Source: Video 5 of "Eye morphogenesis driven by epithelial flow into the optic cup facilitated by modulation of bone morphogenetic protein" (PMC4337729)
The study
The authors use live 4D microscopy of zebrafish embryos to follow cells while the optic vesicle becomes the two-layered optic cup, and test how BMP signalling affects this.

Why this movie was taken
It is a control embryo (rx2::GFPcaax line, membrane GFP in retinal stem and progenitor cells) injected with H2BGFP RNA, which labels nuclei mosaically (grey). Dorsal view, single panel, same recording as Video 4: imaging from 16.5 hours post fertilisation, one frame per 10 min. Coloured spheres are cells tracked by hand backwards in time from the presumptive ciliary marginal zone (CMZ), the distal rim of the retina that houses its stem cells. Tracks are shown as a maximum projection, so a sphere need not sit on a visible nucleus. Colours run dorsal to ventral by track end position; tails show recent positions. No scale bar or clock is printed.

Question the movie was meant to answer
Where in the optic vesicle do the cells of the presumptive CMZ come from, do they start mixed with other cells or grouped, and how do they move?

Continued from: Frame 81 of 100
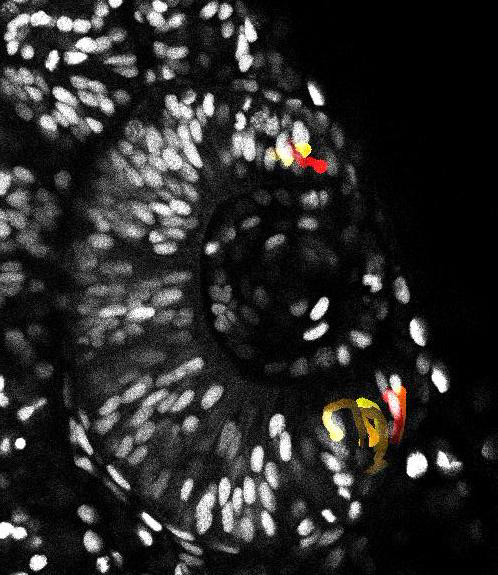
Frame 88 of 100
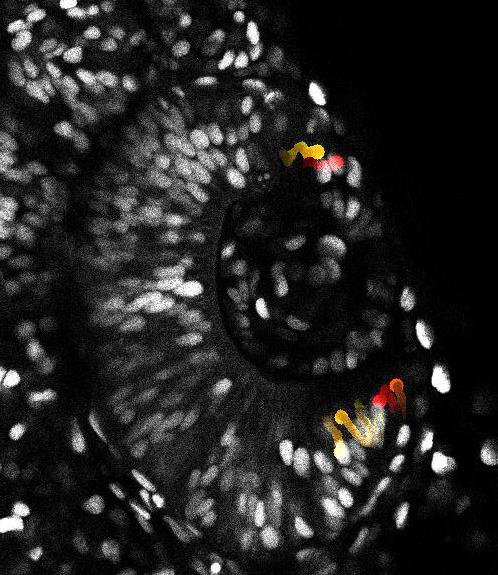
The CMZ precursors at the posterior rim now move in opposing directions, which favours nuclear shuttling within cells already over the edge. Over these 70 minutes the leader nearer the retina retreats further from the lens, then stops. The second cell, which had doubled back, turns brainward and returns toward the lens; it too stops about halfway through. The cell at the crest also seems to retreat, its end hidden by bright nuclei. Of the trailing pair, one bends brainward over the lip while the other nearly halts.

Both visible anterior precursors creep laterally, but the back of the lens and nearby retinal nuclei shift laterally too, so tissue displacement or a changed section may explain much of this. Beside them, a speckled nucleus appears to condense into a bar within ten minutes, probably mitosis. Faint specks later appear between retina and lens, perhaps apoptotic debris.

Slender nuclei now follow the outer border closer to the posterior rim, consistent with pigment epithelium spreading there, still without a marker.

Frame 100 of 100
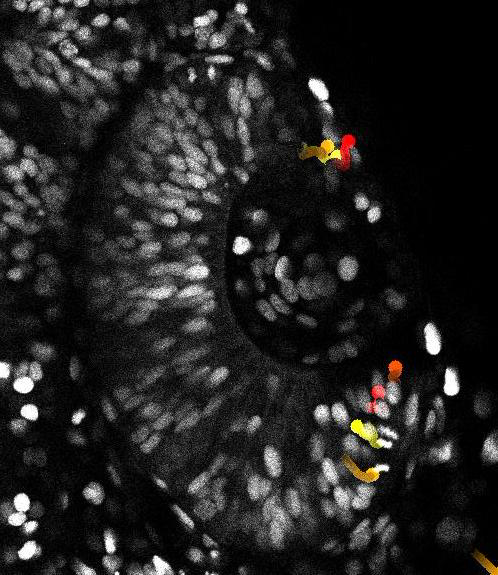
The CMZ precursors have reached the cup rim, and much of their remaining motion now looks like nuclear shuttling within a dividing epithelium. Over these two hours the posterior nucleus furthest from the lens retreats toward the apical, outer side, quickly at first, then stops. A neighbour nearer the crest also retreats, then reverses sharply toward the lens at the end. Near the outer ends of both paths, compact chromatin bars appear by the last frame, including a parallel pair that is probably separating chromatids. This strengthens the shuttling explanation, although projection prevents assigning these mitoses to the tracked cells. The crest cell barely moves. The second cell to have turned over the rim disappears from its place in the last 20 minutes, while a tail coded like it appears outside the eye, probably a tracking error rather than a cell leaving.

Anteriorly, one precursor edges laterally while the other turns forward, away from the lens, late on. Retina and lens shift forward and laterally as well, while surface nuclei nearby stay put, so about half of that forward turn may be movement of the whole eye. The posterior retreats run against this shift and cannot be explained by it.

Across the movie, the two sets stay separate and end at opposite sides of the lens, each mixing dorsoventral destinations. The precursors therefore began regionally grouped and travelled around both vesicle ends, though untracked neighbours' fates remain unknown.

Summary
The optic cup forms as retinal epithelium bends around the lens while cells roll over its rim from the brain-facing side. The tracked CMZ precursors appear to use this route around both ends of the vesicle. At about 16.5 hpf (frame 1) they lay in two sets, mostly on the probable brain-facing side. From about 17.7 hpf (frame 8) the lens-facing layer shifted toward the brain, while the posterior set flowed backward and the anterior set, after a quick lateral start, slowed (frame 26, 20.7 hpf). The posterior cells then rounded the margin, slowing around 23–25 hpf (frames 40–52) while the retina kept bending. By 27 hpf (frame 64) the leaders were curling over the rim and followers were running up behind. From about then the brainward shift ended, and retina and lens drifted laterally, later also forward. By 33 hpf (frame 100) the visible tracks of both sets lay beside opposite edges of the lens. Opposite motions of retinal and rim nuclei, with surface nuclei nearly still, favour epithelial flow over embryo drift. Mitoses continued throughout.

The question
The movie answers this partly. Frame 1 shows precursors in two regional groups rather than scattered across the vesicle, probably in the lens-averted layer. Each group mixes dorsoventral destinations. Frames 8–33 show the groups diverging around the two ends, frames 56–73 show posterior cells turning over the rim, and frame 100 shows both sets flanking the lens. They moved as loose groups, with individual pauses and changes of order.

Video 3, made from the same imaging data, marks the borders between future pigment epithelium and neural retina in this same layer. The anterior set starts beside one border and the posterior set beyond the other, and later the posterior trailing cells travel close ahead of theirs. This fits CMZ precursors lying at the trailing edge of the inflowing retina, next to the pigment epithelium.

The movie does not show whether these regions also held cells destined for other tissues, because neighbours were not tracked. Only eight cells were followed, projection hides depth, and bright nuclei hide anterior tracks. In frames 99–100 one posterior sphere vanishes and a similarly coded tail lies outside the eye, probably a tracking error.

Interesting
1. The two ends behave differently. The anterior set moves early and then slows to roughly half its first pace, yet its net displacement is as large as that of the posterior set, which takes a longer, looping path. The posterior cells may simply have further round the rim to go, the flow may be stronger there, or the eye may be rotating. In other work, blocking rim movement strands cells mainly on the ventral-temporal side (PMC5380436). I am moderately sure of the difference, less of its cause. Tracking many more cells in 3D, with lens and brain landmarks, would test it.

2. After rounding the rim, nuclei move toward and away from the lens (frames 81–100), and compact chromatin bars lie near the outer ends of these paths. In zebrafish retina, nuclear movement is largely random except for brief, directed apical moves before mitosis (PMC2791877), so the quick retreats fit precursors that are still cycling rather than quiescent. Confidence is moderate. Tracking nuclei with membranes and a cell-cycle reporter, then blocking S phase, would test it.

3. Nuclear fragments appeared at the lens margin and the surface beside it in two spells, about 21.2–22.2 hpf (frames 29–35) as the lens rounded up, and about 23.5–24.7 hpf (frames 43–50). Apoptosis might help the lens separate from the ectoderm, or may be incidental or injection damage. I am fairly sure of cell death but unsure of its role. Caspase staining in uninjected embryos, and caspase inhibition, would test this.

